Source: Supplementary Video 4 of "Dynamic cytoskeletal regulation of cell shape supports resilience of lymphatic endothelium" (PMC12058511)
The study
The authors examine the lymphatic capillaries of mouse ear skin, whose lymphatic endothelial cells (LECs) are oak leaf-shaped, with convex lobes and concave necks, and overlap at their borders. They study junctions, cytoskeleton and cell shape.

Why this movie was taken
To view actin in capillary LECs in a living, sedated mouse. LifeAct-EGFP (grey; labels F-actin) is switched on in LECs by tamoxifen at 6 weeks of age; the mouse is filmed at 9 weeks. Some LECs may be unlabelled and so dark. Genotype in the caption of the parent movie (Video 3): Cdc42 flox/+; LifeAct-EGFP; Prox1-CreERT2, a heterozygous control; a figure legend instead names Vegfr3-CreERT2. Two-photon imaging, one panel, single optical plane, a higher magnification of Video 3. Clock (read as min:s) runs 00:00 to 07:28. The caption gives 1.75 s per frame, but clock and frame count suggest about 2.9 s. Scale bar 10 µm.

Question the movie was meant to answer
How is F-actin arranged in capillary LECs in living skin, and does it change over minutes, and if so where in the cells?

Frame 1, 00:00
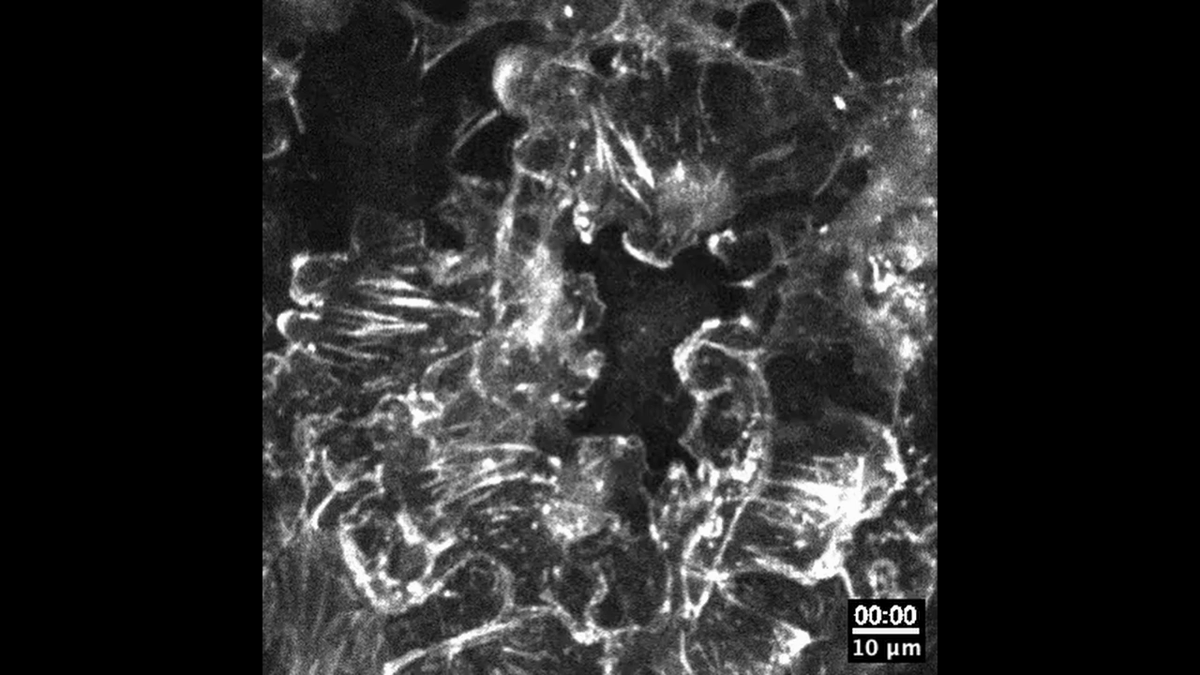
Lymphatic capillaries drain fluid and immune cells from the skin through a single layer of LECs. In these capillaries, discontinuous "button" junctions are known to tie neighbours together, leaving overlapping flaps that let fluid in. Each LEC interlocks with its neighbours through lobes and necks, so its actin must both hold that outline and let it yield as fluid pressure and tissue strain vary. LifeAct-EGFP reports F-actin in the labelled LECs of a heterozygous Cdc42 control, and the movie asks whether this actin is fixed or remodels over minutes.

At the start, the LECs hold F-actin in several distinct arrays. Dense cortical bands follow curved, lobe-like borders, most clearly in the rounded protrusion beside the dark central area and along the scalloped edges below it. Parallel bundles resembling stress fibres run through other lobes, some converging on a bright border, as if transmitting tension to it. Diffuse, fringed patches and short bright tufts at some edges could be lamellipodia-like sheets or overlapping flaps; puncta are scattered nearby. The dark centre is probably an unlabelled LEC or tissue outside the optical plane, so it cannot be read as a hole in the wall. One frame cannot show which arrays are turning over; edges with fringes and tufts are the likeliest candidates.

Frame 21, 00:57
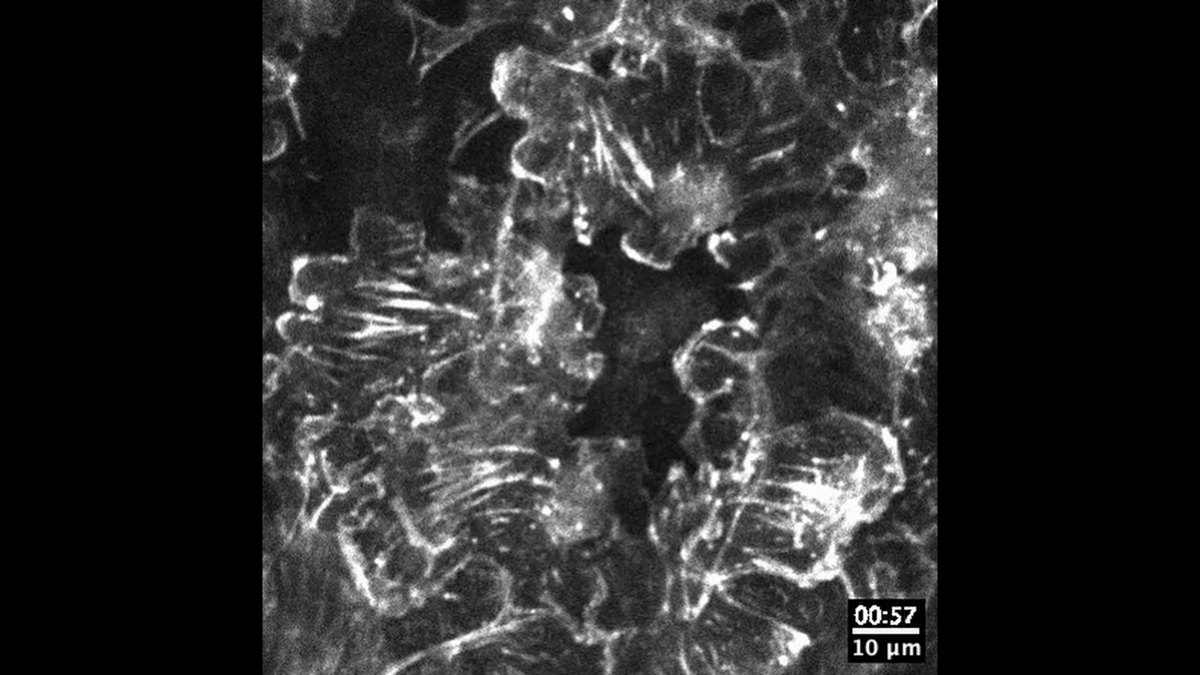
The LECs keep their overall shape through this first minute, so the actin that holds the lobes looks stable on this timescale. The parallel bundles in the lobes stay in place and keep their orientation, as expected if they are anchored at both ends and under tension. The cortical bands still trace the same lobes and necks, and most scalloped borders around the dark centre hold their position.

One edge facing the dark centre does remodel. At the tip of a narrow lobe next to the fringed patch above the centre, a hook-shaped tuft of F-actin sends a limb along the lobe's edge, and the bright limb lengthens steadily by about 1.5 µm. Its root and the bright foci nearby stay put, so local actin assembly or bundling in a small protrusion is more likely here than a shift of the tissue, although one optical plane cannot exclude a tilt.

Other small changes are less certain. In the large lobe with the brightest bundles, separate fibres become easier to see and a faint arc extends along its upper margin. A bright punctum strengthens in the neck between two small lobes. The arc could be a thin sheet spreading, but rings and fibres also emerge elsewhere while other bands fade, so a slight shift of the tissue through the optical plane is at least as likely.

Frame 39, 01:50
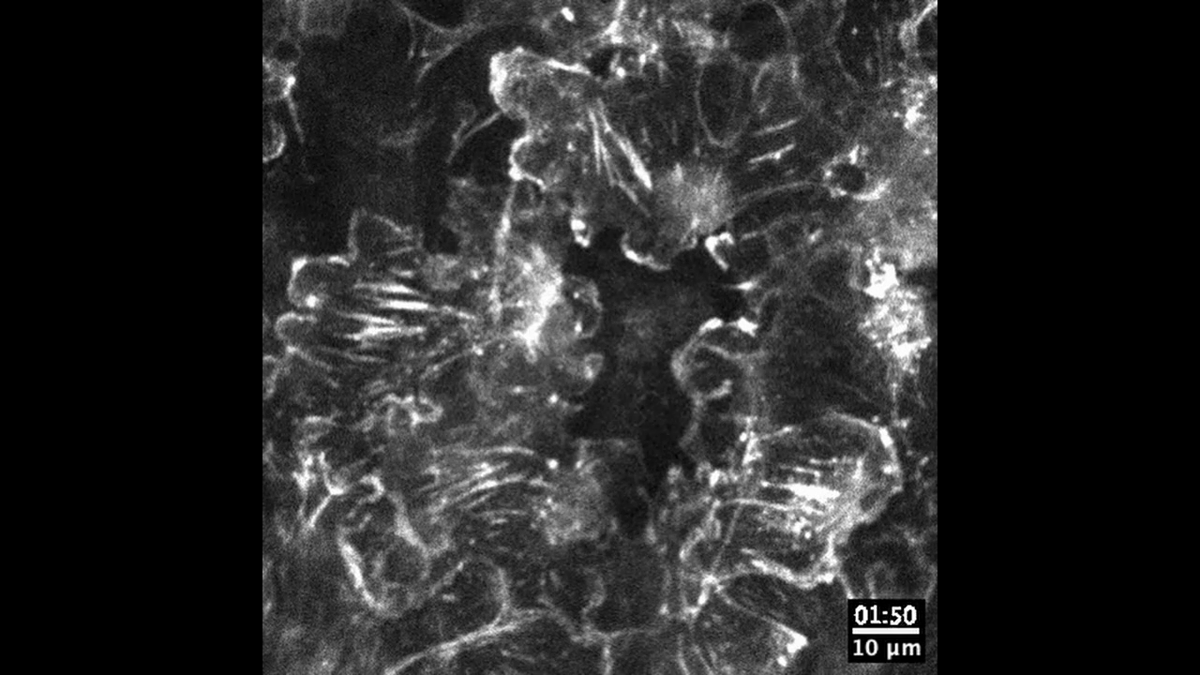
The LECs keep their outlines while parts of the actin inside them change over tens of seconds. In the large lobe with the brightest bundles, the dense mesh and cross-branches near its far border thin gradually, leaving the parallel fibres and the cortical band more distinct. A thin strand also emerges from about 01:24 along the lobe's upper margin, starting at the bright tuft in the neck. The lobe may be disassembling loose mesh while keeping its tension-bearing bundles.

At the edge facing the dark centre, the hooked tuft's limb stops lengthening at about 01:10, some 2 µm beyond its starting point, and then holds. The cell therefore seems to have made one short actin-rich extension and kept it, rather than cycling in and out. The bright arc on the adjacent lobe does the opposite: its far half fades, leaving only the half farther from the hook.

One small lobe facing the darker tissue changes shape: its squared edge becomes a pointed, sloping one, possibly a thin flap partly retracting. The rounded lobe above the dark centre gains cortical signal along its top.

Fibres and rings also appear elsewhere as fringed patches dim, so slow movement through the optical plane could explain much of this, even the lobe's apparent retraction. The neck punctum that strengthened earlier has weakened, so it may be transient.

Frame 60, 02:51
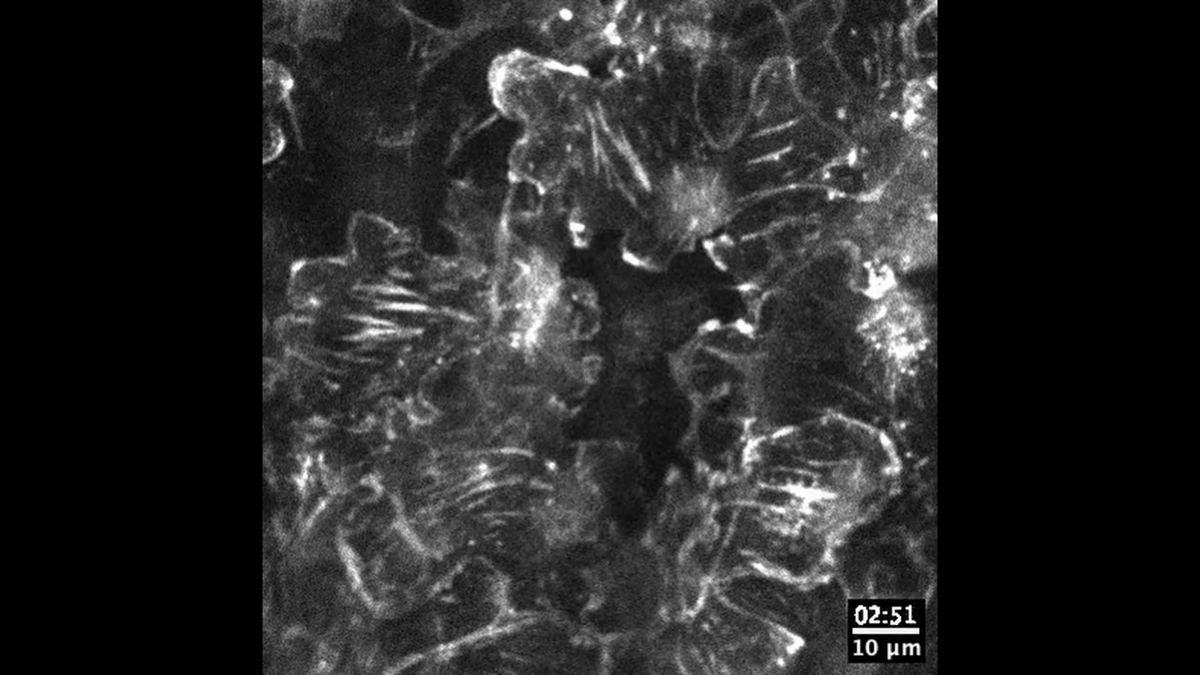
The LECs still hold their lobed outlines, while the large lobe with the brightest bundles appears to reinforce its cortex. The strand along its upper margin gradually brightens and thickens, so that the tuft in the neck and the arc on the far side now nearly join into one band. The border itself hardly moves, which suggests actin building up or bundling along an existing edge rather than protrusion. Inside this lobe, a long fibre on the neck side fades and faint arcs appear beneath the upper margin, yet the brightest bundle stays in place. Stress fibre-like bundles in other lobes also persist.

Across the capillary, curved borders emerge on one side while small lobe borders and a ring fade on the other. This regional pattern fits the wall tilting or drifting through the optical plane, which could also explain part of the band's strengthening. The small lobe I thought was retracting withdraws no further, weakening that reading.

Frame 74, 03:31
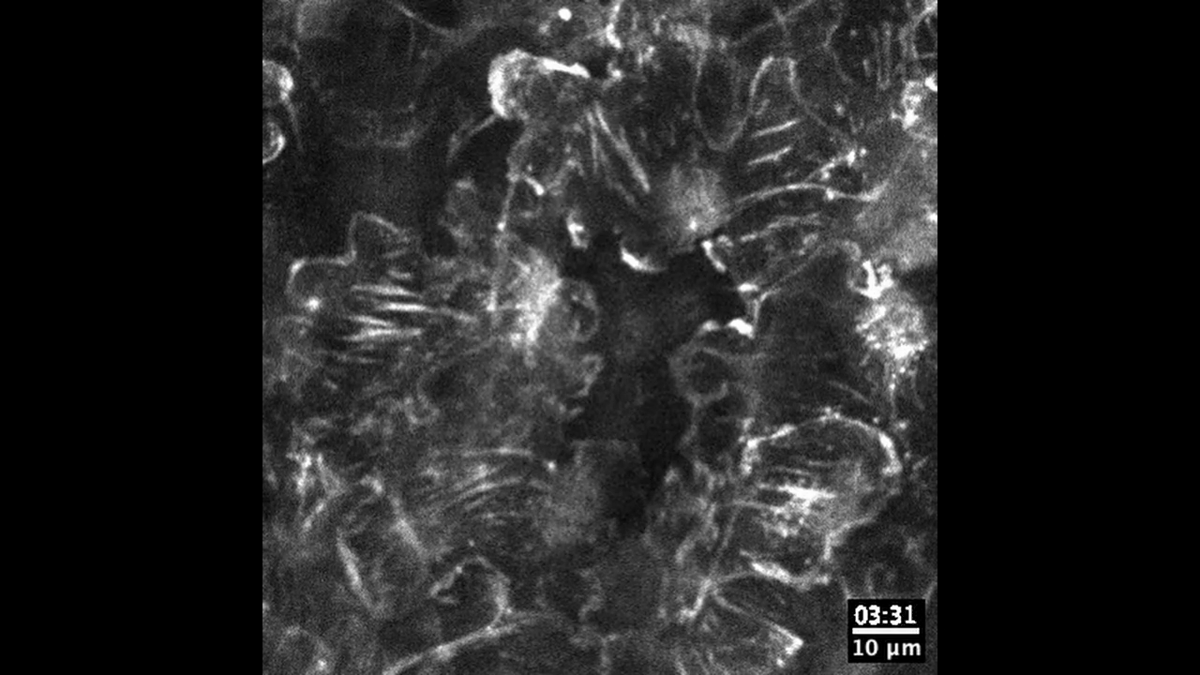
The LECs keep remodelling actin at borders and in small lobes, while the main bundles and overall outlines hold. The reinforced band over the large lobe stays in place with little further thickening, so its build-up seems to have slowed, and the brightest bundle beneath it is still anchored.

Activity is clearer at the scalloped edge beside the dark centre. The uppermost small lobe there gradually rounds up: its angular side softens, the cross-fibre under its cap fades, and a curved lower border makes its actin look more like a closed ring. Losing a straight tension-bearing strand while cortical actin persists could let the lobe relax into a rounder shape. From the neck above it, a thin straight strand sharpens toward a neighbouring border, possibly a bundle coming under tension.

A narrow lobe farther away also gains outline, while borders on the opposite side of the capillary dim. That regional pattern again suggests slight tilt or drift, so the rounding and new strand may partly be different depths of the same cells.

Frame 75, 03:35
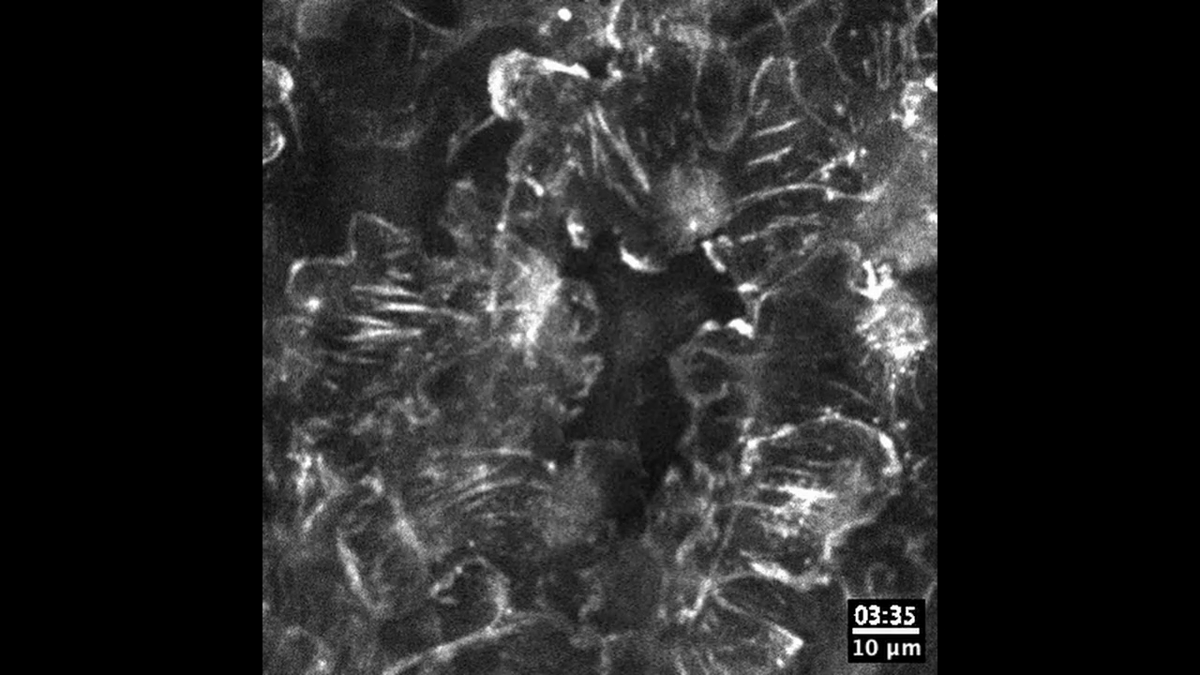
The LECs do not visibly rearrange over these four seconds. The large lobe keeps its cortical band, its brightest bundle and the mesh beside it, while the rounded small lobe next to the dark centre keeps its ring-like actin. The view brightens by about 6%, but the dark centre brightens as much as the cells, so this does not report more F-actin.

This stillness suggests that the changes at the large lobe's margin and in the small lobe build up over tens of seconds rather than in abrupt contractions or rapid edge ruffling, at least in this interval. It does not show that the actin is inert: filaments could exchange subunits while the amount of F-actin stays constant, and LifeAct would still report an unchanged pattern. The tissue also shows no sudden shift here, so any movement through the optical plane is probably slow, which leaves drift as a possible contributor to the earlier gradual changes.

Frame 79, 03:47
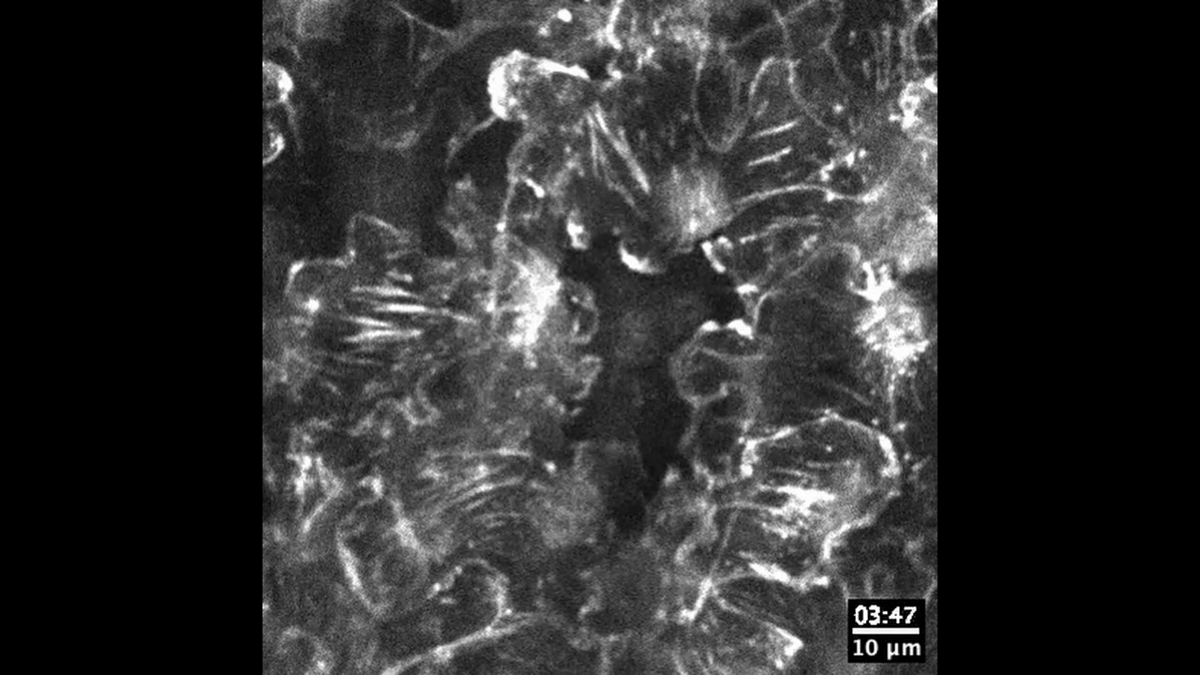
The LECs keep their lobes, bundles and cortical bands in place over these twelve seconds, so no abrupt contraction or protrusion occurs. The large lobe's reinforced band and brightest bundle are essentially unchanged, and the hooked limb facing the dark centre keeps its length.

Thin actin structures look clearer, but F-actin has probably not increased. The small lobe's cortical ring, the fringed patch above the centre and the wavy and loop-shaped borders brighten together by roughly 15 to 20%, and the unlabelled dark centre brightens by about as much. A rise shared with a region that has no visible actin arrays is an imaging change, not assembly starting at once in many lobes.

The cross-fibre under the rounded lobe's cap is visible again, though hardly stronger relative to its surroundings. The strand therefore persisted when it seemed to fade, which weakens my suggestion that its loss let the lobe relax. Relative brightness among neighbouring structures, rather than brightness itself, is the safer guide to actin changes from here.

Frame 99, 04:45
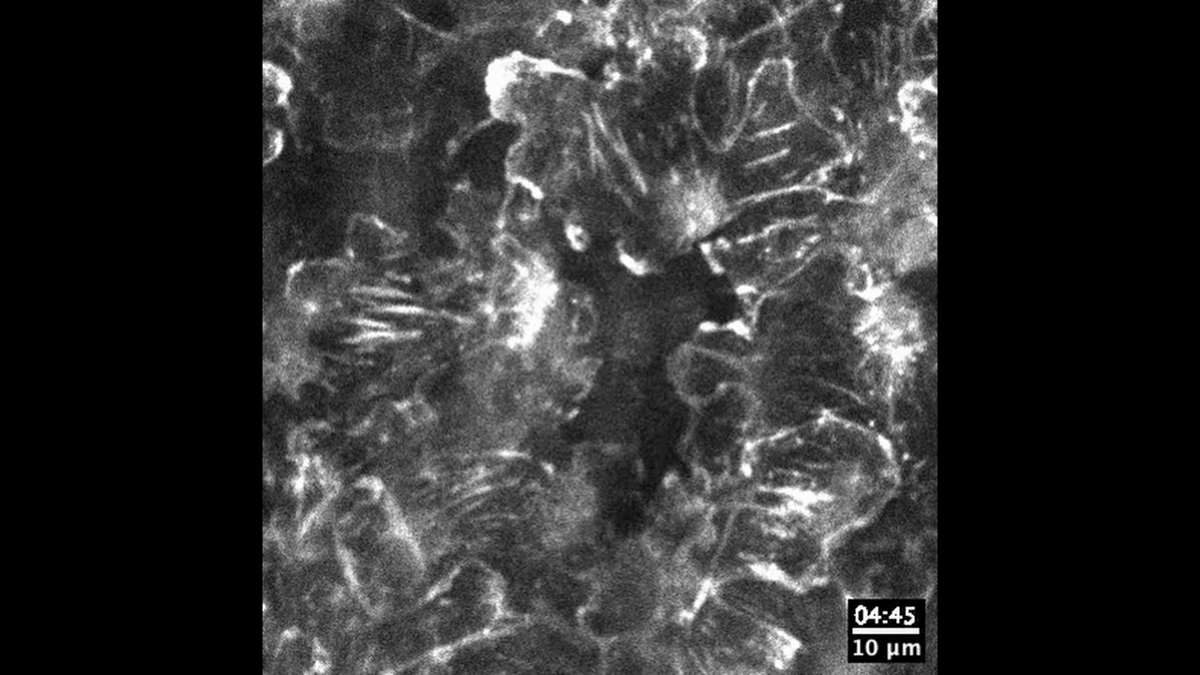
The LECs hold their main bundles and lobed outlines for another minute while actin at some borders is rearranged, so turnover appears concentrated at edges. The clearest case is the bright tuft beside the fringed patch, across a dark-looking lobe from the central gap. Its short finger-like projections give way over about half a minute to a small loop of cortical actin, which then dims. A small protrusion or overlapping flap may be reshaping there, with bundled spikes replaced by a thin curved edge.

In the neighbouring narrow lobe, the upper border becomes more continuous and several puncta appear beneath it, possibly local actin assembly. Farther out, actin links a branched junction to the loop-shaped border above, while the short parallel bars between these borders stay fixed.

Across the dark centre, small wavy borders blur into diffuse signal as the loops opposite sharpen. This again fits slow tilt through the optical plane, but the tuft changes form as well as brightness, making remodelling more plausible there.

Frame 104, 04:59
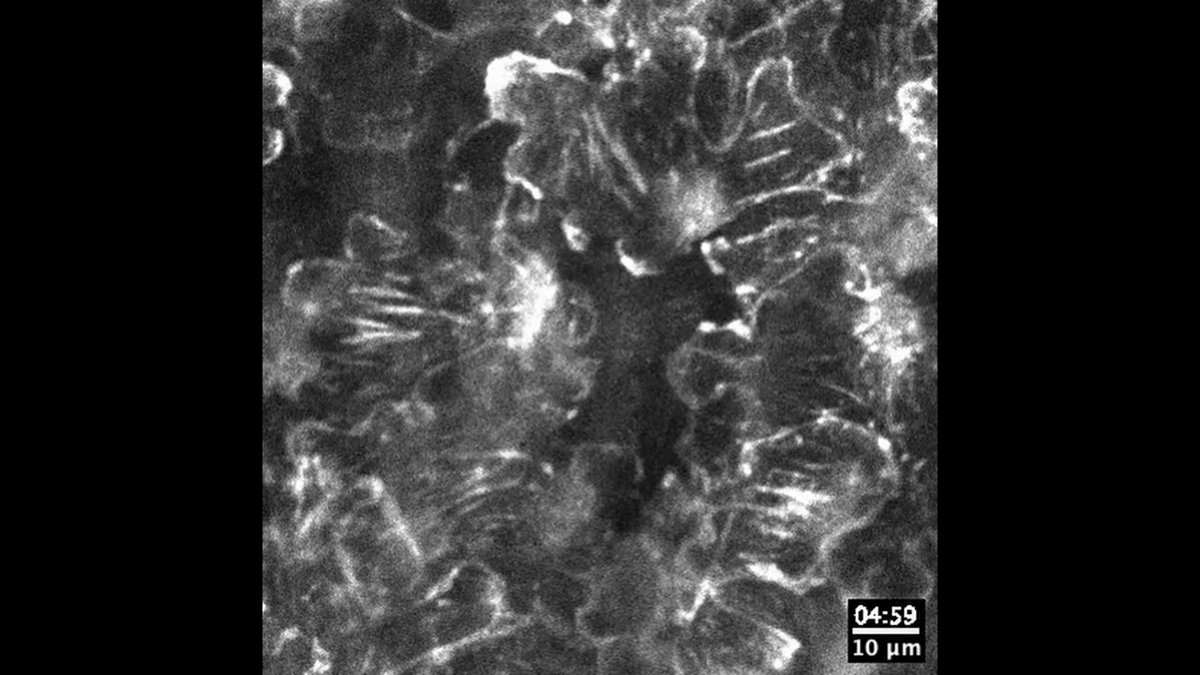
The LECs keep their stress fibre-like bundles anchored over these fourteen seconds, while thin cortical actin at lobe margins changes gradually. The dark-looking lobe beside the central gap now shows a nearly continuous cortical line across its top, ending in a hook where the small loop had replaced the tuft's projections. That loop may therefore be part of this lobe's border rather than a separate protrusion. In the narrow lobe above, several puncta have dimmed, so any local assembly there was probably brief.

The large lobe's brightest bundles and outline hold, but its far upper band looks more beaded, with F-actin concentrated in one compact spot. Actin may be gathering at an attachment site, though LifeAct alone cannot identify a junction.

Elsewhere, one small scalloped lobe loses part of its border and an elongated lobe across the capillary dims along one side, while fine fibres and small outlines emerge near the gap. These scattered gains and losses, without displacement of the main borders, again fit slow movement through the optical plane.

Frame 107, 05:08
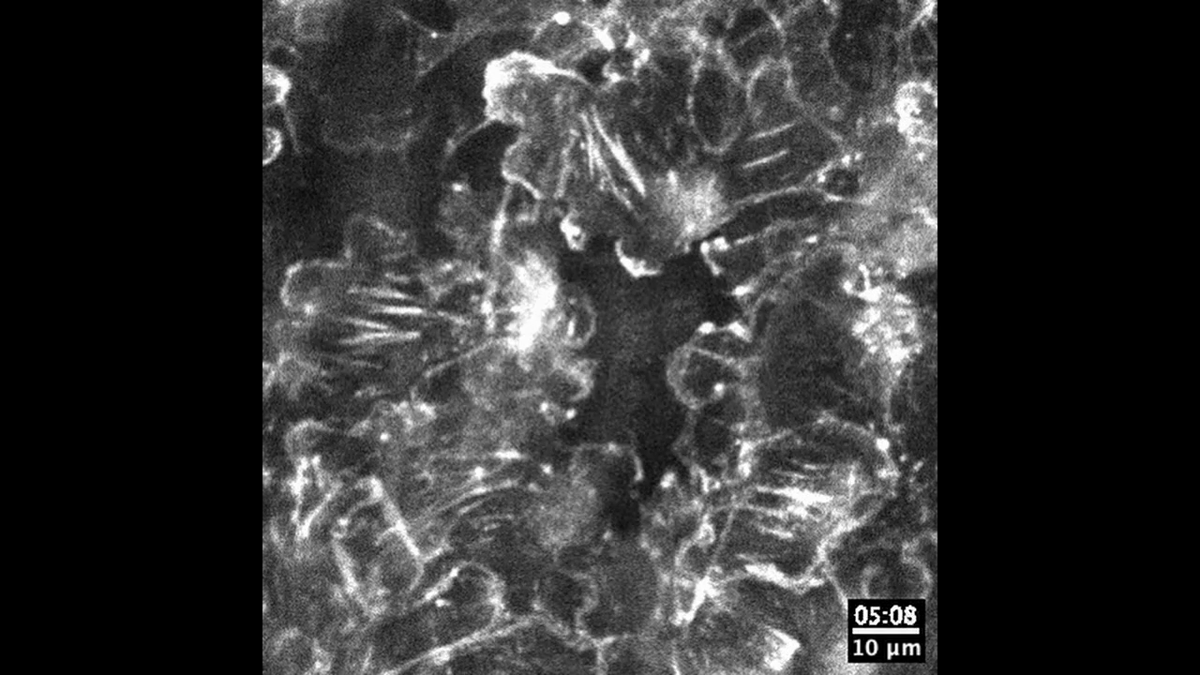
The LECs keep their lobes and anchored bundles over these nine seconds, but a different depth of the thin wall seems to have entered the optical plane. The bundles above the dark centre resolve into crisp separate fibres, and the small lobe beside the centre shows a sharper ring and cross-fibre. Small rounded borders also emerge near the loop-shaped border just as that loop dims. Such coordinated gains and losses, with little lateral displacement, fit axial movement better than simultaneous assembly and disassembly.

The large lobe's upper band fades within seconds while its compact far spot persists. This weakens my earlier reading that the lobe was reinforcing its cortex; that strengthening may largely have been focus.

The dark-looking lobe's single top line becomes fainter and partly doubled. Two edges lying close together could be overlapping neighbouring LECs, as expected of flaps, though LifeAct cannot assign each edge to a cell. The bright spots at the nearby necks stay put, consistent with stable actin concentrations there.

